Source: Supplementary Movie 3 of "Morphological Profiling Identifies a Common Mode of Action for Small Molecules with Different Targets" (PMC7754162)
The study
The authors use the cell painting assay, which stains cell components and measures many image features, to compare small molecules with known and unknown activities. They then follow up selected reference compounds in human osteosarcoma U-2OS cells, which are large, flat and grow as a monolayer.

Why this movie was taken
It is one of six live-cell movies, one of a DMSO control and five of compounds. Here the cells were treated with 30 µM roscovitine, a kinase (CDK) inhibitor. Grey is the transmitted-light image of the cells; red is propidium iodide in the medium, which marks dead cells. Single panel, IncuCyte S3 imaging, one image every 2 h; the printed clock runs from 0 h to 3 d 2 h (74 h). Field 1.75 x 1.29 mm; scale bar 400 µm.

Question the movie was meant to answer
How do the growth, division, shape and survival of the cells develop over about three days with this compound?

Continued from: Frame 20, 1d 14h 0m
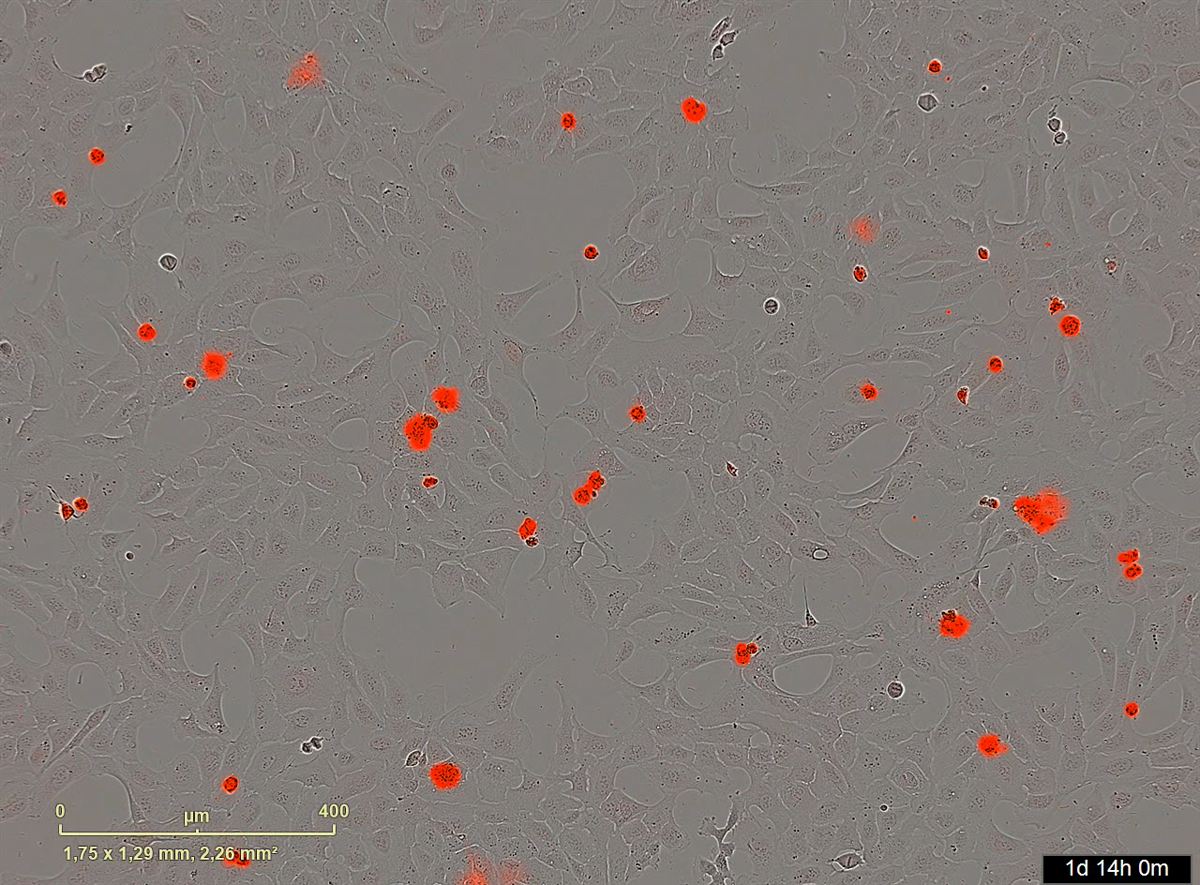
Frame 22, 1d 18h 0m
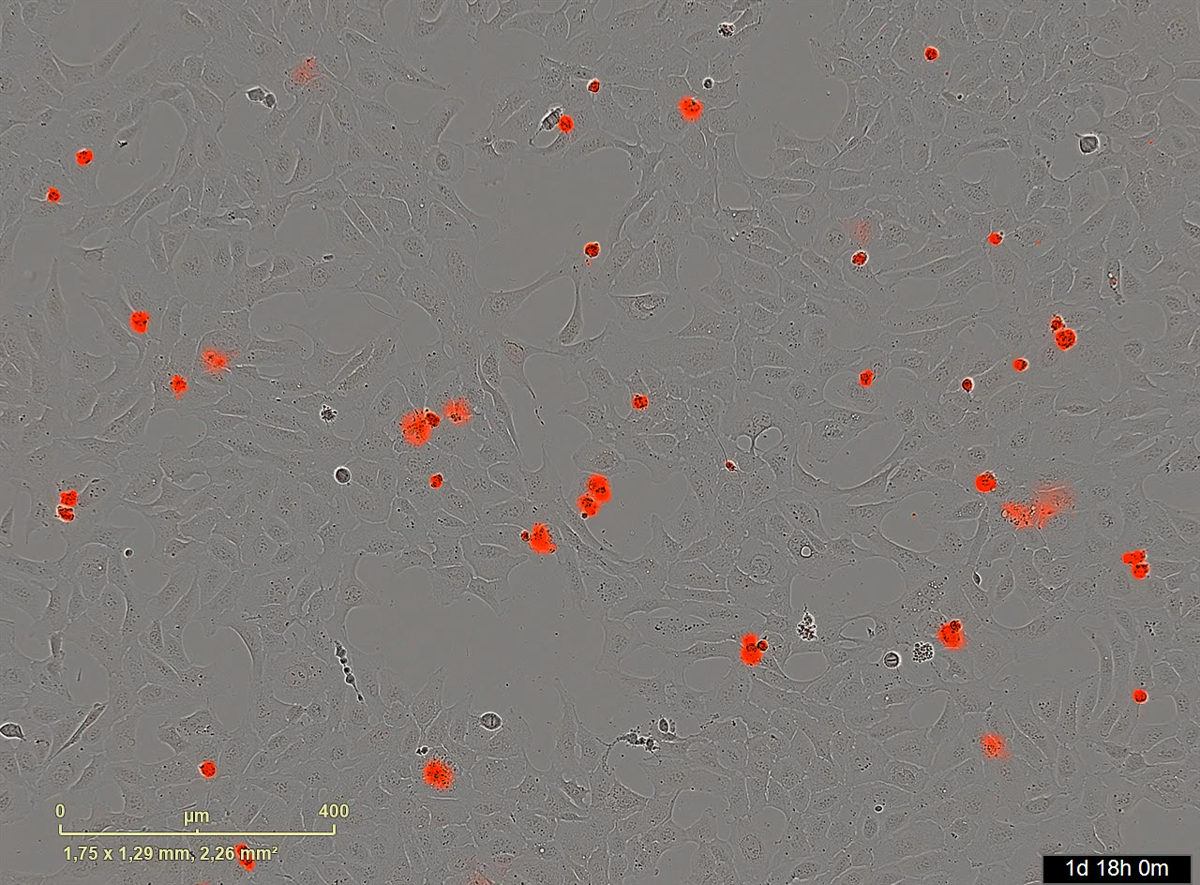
Death and mitosis continue side by side, with a fresh group of cells now entering apoptosis. Two strongly blebbing cells appear at lower right and still exclude propidium iodide, so their membranes are sealed. One occupies the place of the slender tethered cell, present until 40 h, implying conversion to fragments within about 2 h. A new knobbly cell near the upper edge went from partly labelled at 40 h to strongly labelled at 42 h, and the partly labelled pair beside the large dead mass has also fully lost its barrier. That mass and several other corpses fade as their DNA probably disperses.

Of the barred cells at 38 h, those in the upper left and right of centre lost their rounded form by 40 h, consistent with exit from mitosis. The lower-right one appears to remain round, with a midline bar at 42 h. If it is the same cell, mitosis is prolonged, perhaps by a checkpoint delay, but replacement by a neighbour is possible. Other cells round up, while gaps persist: turnover without clear expansion.

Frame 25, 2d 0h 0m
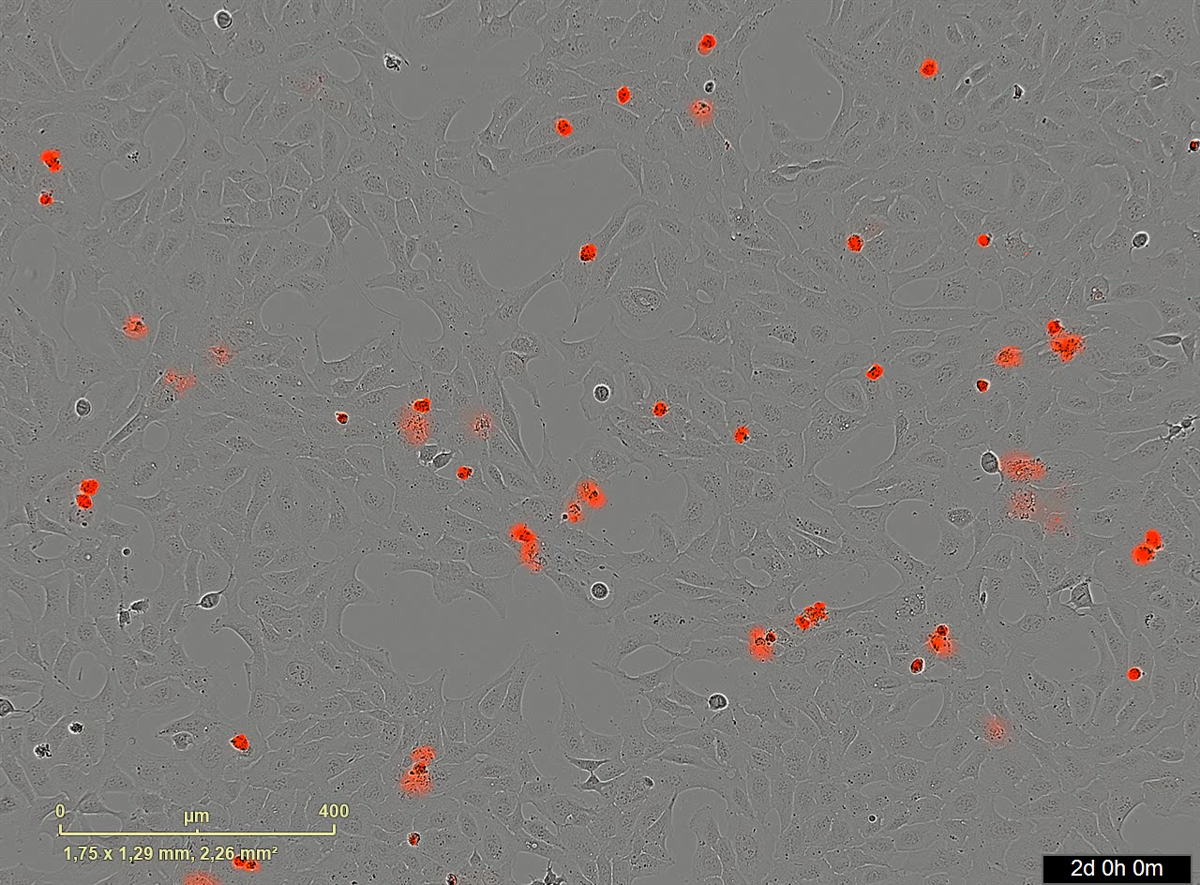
Roscovitine-treated cells keep entering mitosis at 48 h, but some may be slow to leave it. A cell near the centre that is narrowing with tethers at 44 h is round at 46 and 48 h in roughly the same place. In the DMSO control nearly every rounded, barred or paired cell has respread by the next frame 2 h later, so if this is one cell it suggests a spindle-checkpoint delay, although replacement by a neighbour remains possible. Exit is not blocked: most mitotic-like cells seen here at 44 h have flattened by 46 h, and the stretched, barred cell beside a gap at 46 h has lost that form by 48 h, probably by dividing. The lower-right barred cell flagged at 42 h is no longer identifiable by 46 h.

Both blebbing cells at lower right admitted propidium iodide by 44 h and labelled more strongly by 46 h; one then broke into a wider cluster while the other condensed, again fitting apoptosis with secondary necrosis. A beaded, stretched cell beside the lower-left gap vanished by 44 h without visible dye uptake, so it may have respread or detached. Older corpses fade as new ones appear, and open gaps persist.

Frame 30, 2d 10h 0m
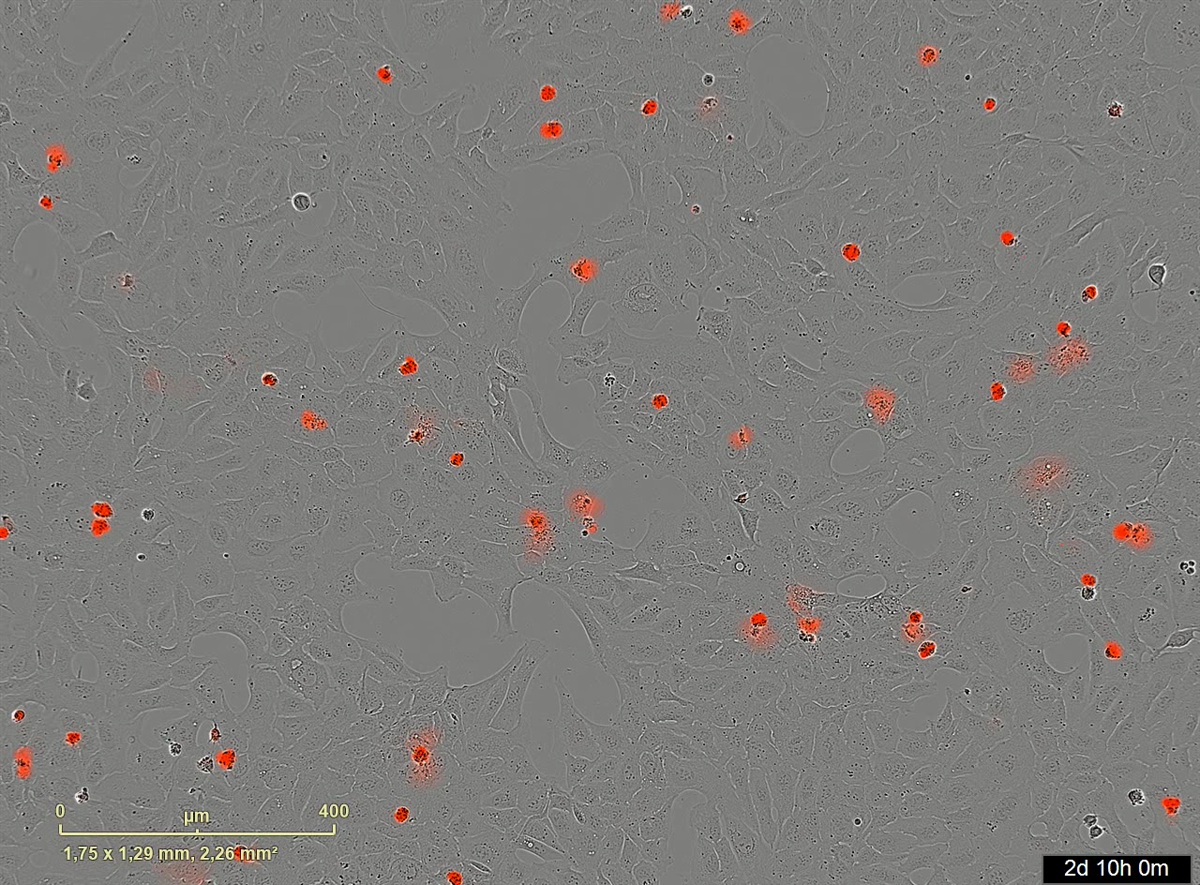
Roscovitine-treated cells go through another burst of division while death continues. At 52 h several cells on the right are round or stretched with metaphase-like bars, and a tight, dye-excluding pair lies nearby. These forms are gone by 54 h, probably through division and respreading, so many cells still exit mitosis promptly. The slow cell near the centre still looks round at 50 h; at 52 h two unequal refractile bodies joined at a point lie in its place, and by 54 h they are flat. It probably divided after at least 4 h rounded, so any delay was overcome. A small knobbly cell lies beside them by 58 h, but I cannot link it to that division. Few mitotic-like cells remain at 58 h, another lull.

A vacuolated cell on the right shrinks by 52 h, takes up some propidium iodide by 54 h and stains strongly by 58 h, so its barrier fails gradually. Nearby, a compact corpse spreads into a broad, granular patch by 54 h, probably as its chromatin disperses. New knobbly cells, some still sealed, appear in the lower corners. Gaps persist and change little, so division is roughly replacing losses.

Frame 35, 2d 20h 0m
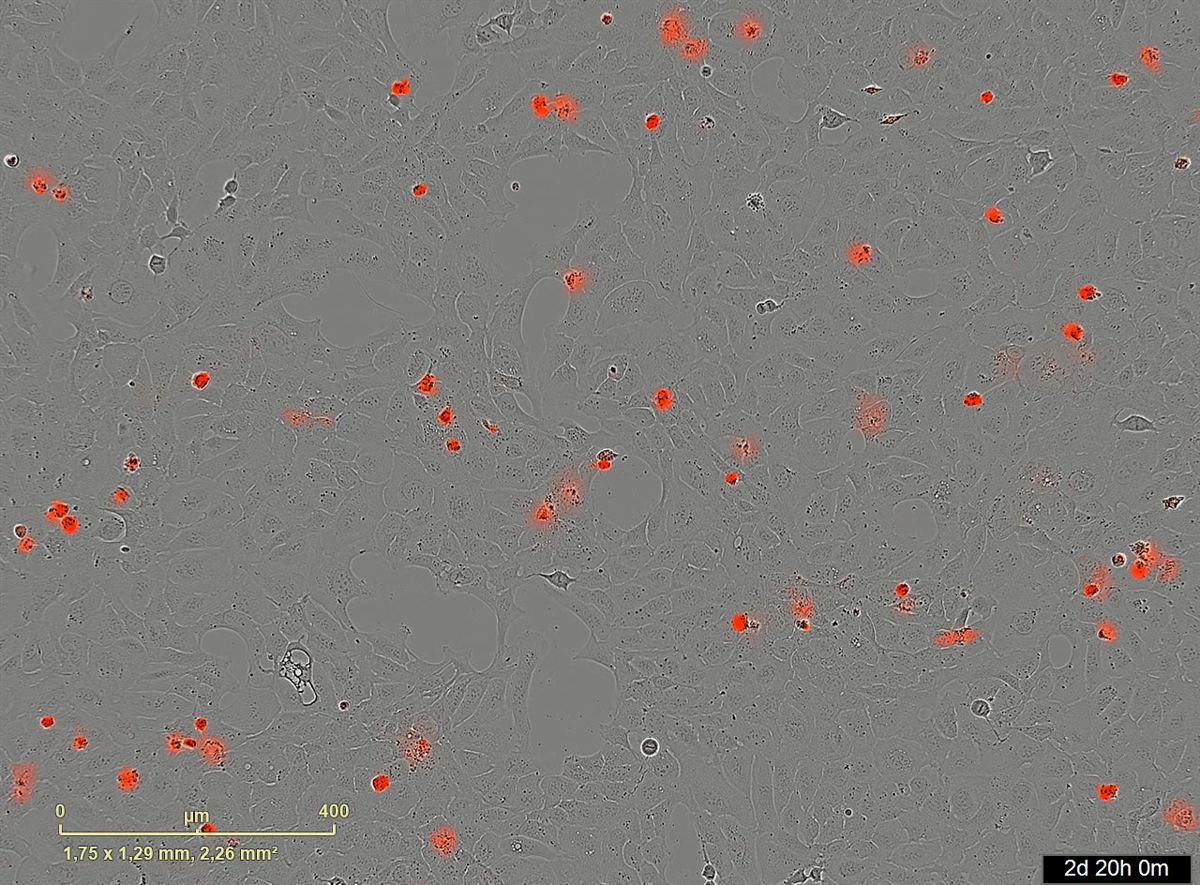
Roscovitine-treated cells keep dividing and dying through 68 h, but one cell beside the lower-left gap now shows severe vacuolation. Small vacuoles near its nucleus at 58 h multiply by 60 h and become large, thin-walled chambers by 66-68 h, probably by swelling and fusion. It still excludes propidium iodide, so this looks like endolysosomal or macropinosomal stress rather than membrane rupture. This is probably the same cell that vacuolated at 8-20 h: after clearing, it stayed flat, with a large nucleus, near the same spot and did not visibly divide. The stress therefore recurred, and this time it worsens over 10 h. The DMSO control also holds a few cells packed with vesicles, so a single such cell cannot establish a drug effect.

Death remains fast once visible. The dye-excluding, knobbly cells at lower left label by 62 h, and another left-side cell, sealed at 66 h, is partly labelled by 68 h. Older corpses fade and spread.

Mitosis recovers from the 58 h lull: rounded or stretched cells with metaphase-like bars appear by 60-62 h, and round, barred cells and tight pairs remain at 68 h. CDK1 activity therefore persists late. Open gaps narrow only slightly, and the flat survivors are visibly large, so spreading as well as division may be filling the space.

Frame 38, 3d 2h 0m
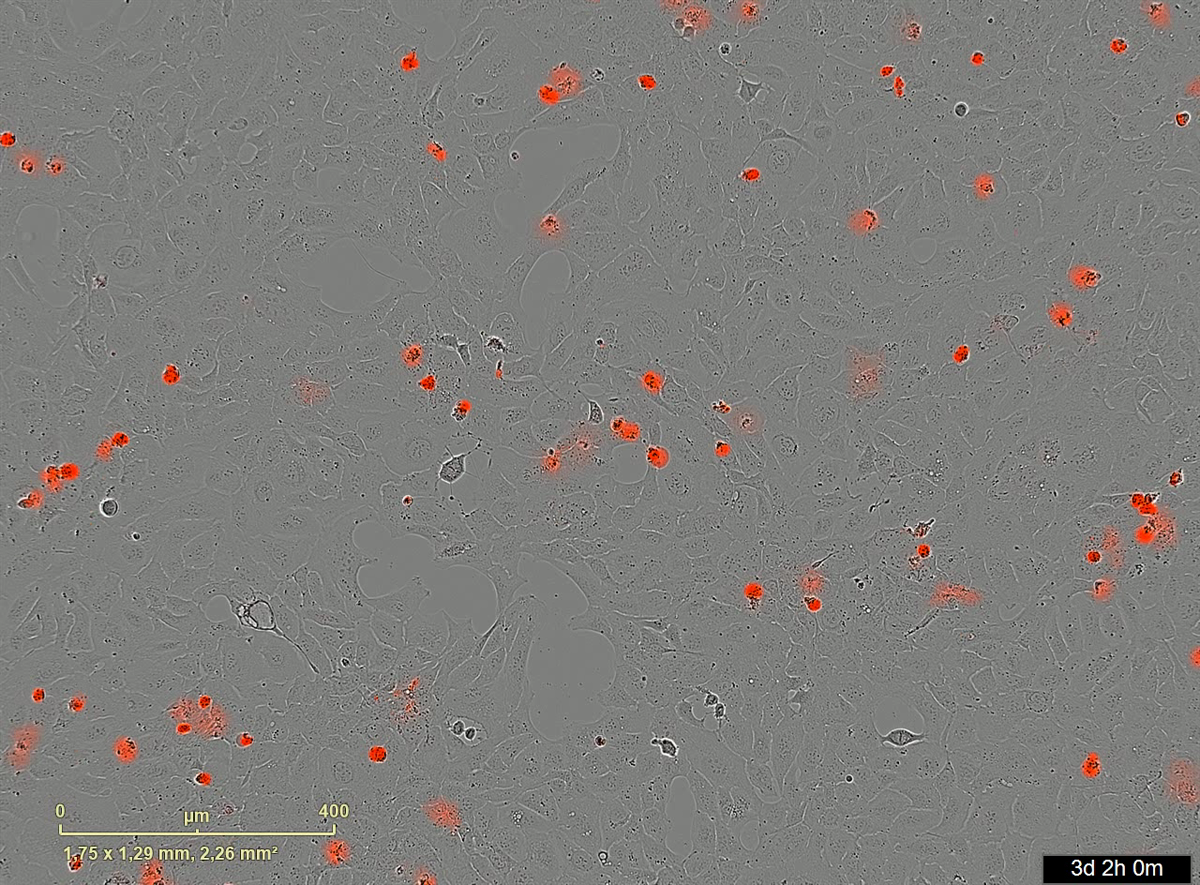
Roscovitine-treated cells end the test still dividing and dying. A cell with a metaphase-like bar on the right at 72 h loses that form by 74 h, while another barred cell and a tight, dye-excluding pair are present at the end. Two rounded cells, however, hold nearly the same places for about 4 h: one on the left from 70 to 74 h, one at lower centre from 68 to 72 h. The latter carries a bar at 68 h, and its position then holds a lobed, dye-excluding cell, perhaps from faulty division or early death. This strengthens the case for mitotic delay in some cells, though replacement remains possible.

The upper blebbing cell, sealed at 68 h, admits propidium iodide gradually and stains strongly by 74 h. The severely vacuolated cell instead keeps its barrier, with fewer large vacuoles and a long process, so vacuolation has not killed it yet.

Open gaps remain within a largely intact sheet of broad, flat cells. The DMSO control is by now a closed sheet of many smaller, tightly packed cells, so the compound has slowed population growth without arresting it. The control also shows over 200 labelled bodies against nearly sixty here; its late dying, which came after the sheet closed, probably reflects crowding, so the final dead count is not a measure of drug toxicity.

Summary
U-2OS cells grow as a flat sheet, rounding up to divide and respreading as daughters. Roscovitine is expected to hinder this cycle through CDK1 and CDK2 and, at 30 µM, perhaps to reduce survival proteins through CDK7 and CDK9. The sparse culture at 0 h became clearly denser by 16-34 h, then filled only slowly, and gaps were still open at 74 h. Rounded cells with metaphase-like bars and daughter-like pairs recurred until 74 h, so CDK1 was never fully blocked. Death rose in parallel: about ten clear propidium iodide-positive bodies at 16 h became nearly forty at 36 h, held there until about 54 h, and reached nearly sixty by 74 h. Dying cells typically blebbed while sealed, then admitted dye within hours, fitting apoptosis followed by secondary necrosis, although nothing here reports caspases, and one study found no clear caspase-3 or PARP cleavage in U-2OS given roscovitine at its IC50 [PMC5127503]. Corpses then frayed and faded, so these counts understate cumulative loss.

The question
Growth and division continue but are slowed. The DMSO control, matched by file order, had filled most of its open ground by 26 h and became a packed sheet of small cells, while treated survivors stayed fewer, broad and flat. Mitotic-like cells at 16, 38, 48 and 74 h show that division persists, although 2 h sampling misses most cleavages and cannot measure cycle length. Survival differs with time: labelled bodies match the control at 16 h (about ten each), are twice as many at 34 h (thirty-seven against eighteen), and are far fewer at 74 h (fifty-eight against over two hundred), when the crowded control is dying. A moderate, asynchronous killing by the compound is therefore likely at 26-48 h, but most treated cells survive. The evidence is one field per condition, and the compound match is itself uncertain.

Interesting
Some cells may stall in mitosis. Rounded cells held nearly the same place for 4 h or more (46-50, 68-72 and 70-74 h), while most others exited within one interval, as nearly all control cells did. One stalled cell apparently divided by 52 h; another became lobed by 74 h. This could reflect a spindle-checkpoint delay. Confidence is moderate, because neighbours could replace one another; image H2B-labelled chromosomes every few minutes, with and without an MPS1 inhibitor.

Vacuolation can be reversible and recur. Probably one and the same cell swelled large vacuoles at 8-20 h, lost them by 22 h, stayed flat without visibly dividing, and vacuolated again from 58 h, still sealed at 74 h. This could mean endolysosomal stress or macropinocytosis. I am confident of the vacuoles, not of a drug link, since control cells also carry vesicle clusters; test with LAMP1, EEA1 and dextran uptake beside DMSO.

Mitotic-like cells came in waves, with lulls near 2, 8-10, 36 and 58 h. The control showed no matching troughs at 2, 8 or 36 h, so the early lulls probably reflect a temporary block before mitosis that cells then escape. Chance in a small field could still explain the later ones; count mitoses across many fields and use FUCCI reporters.

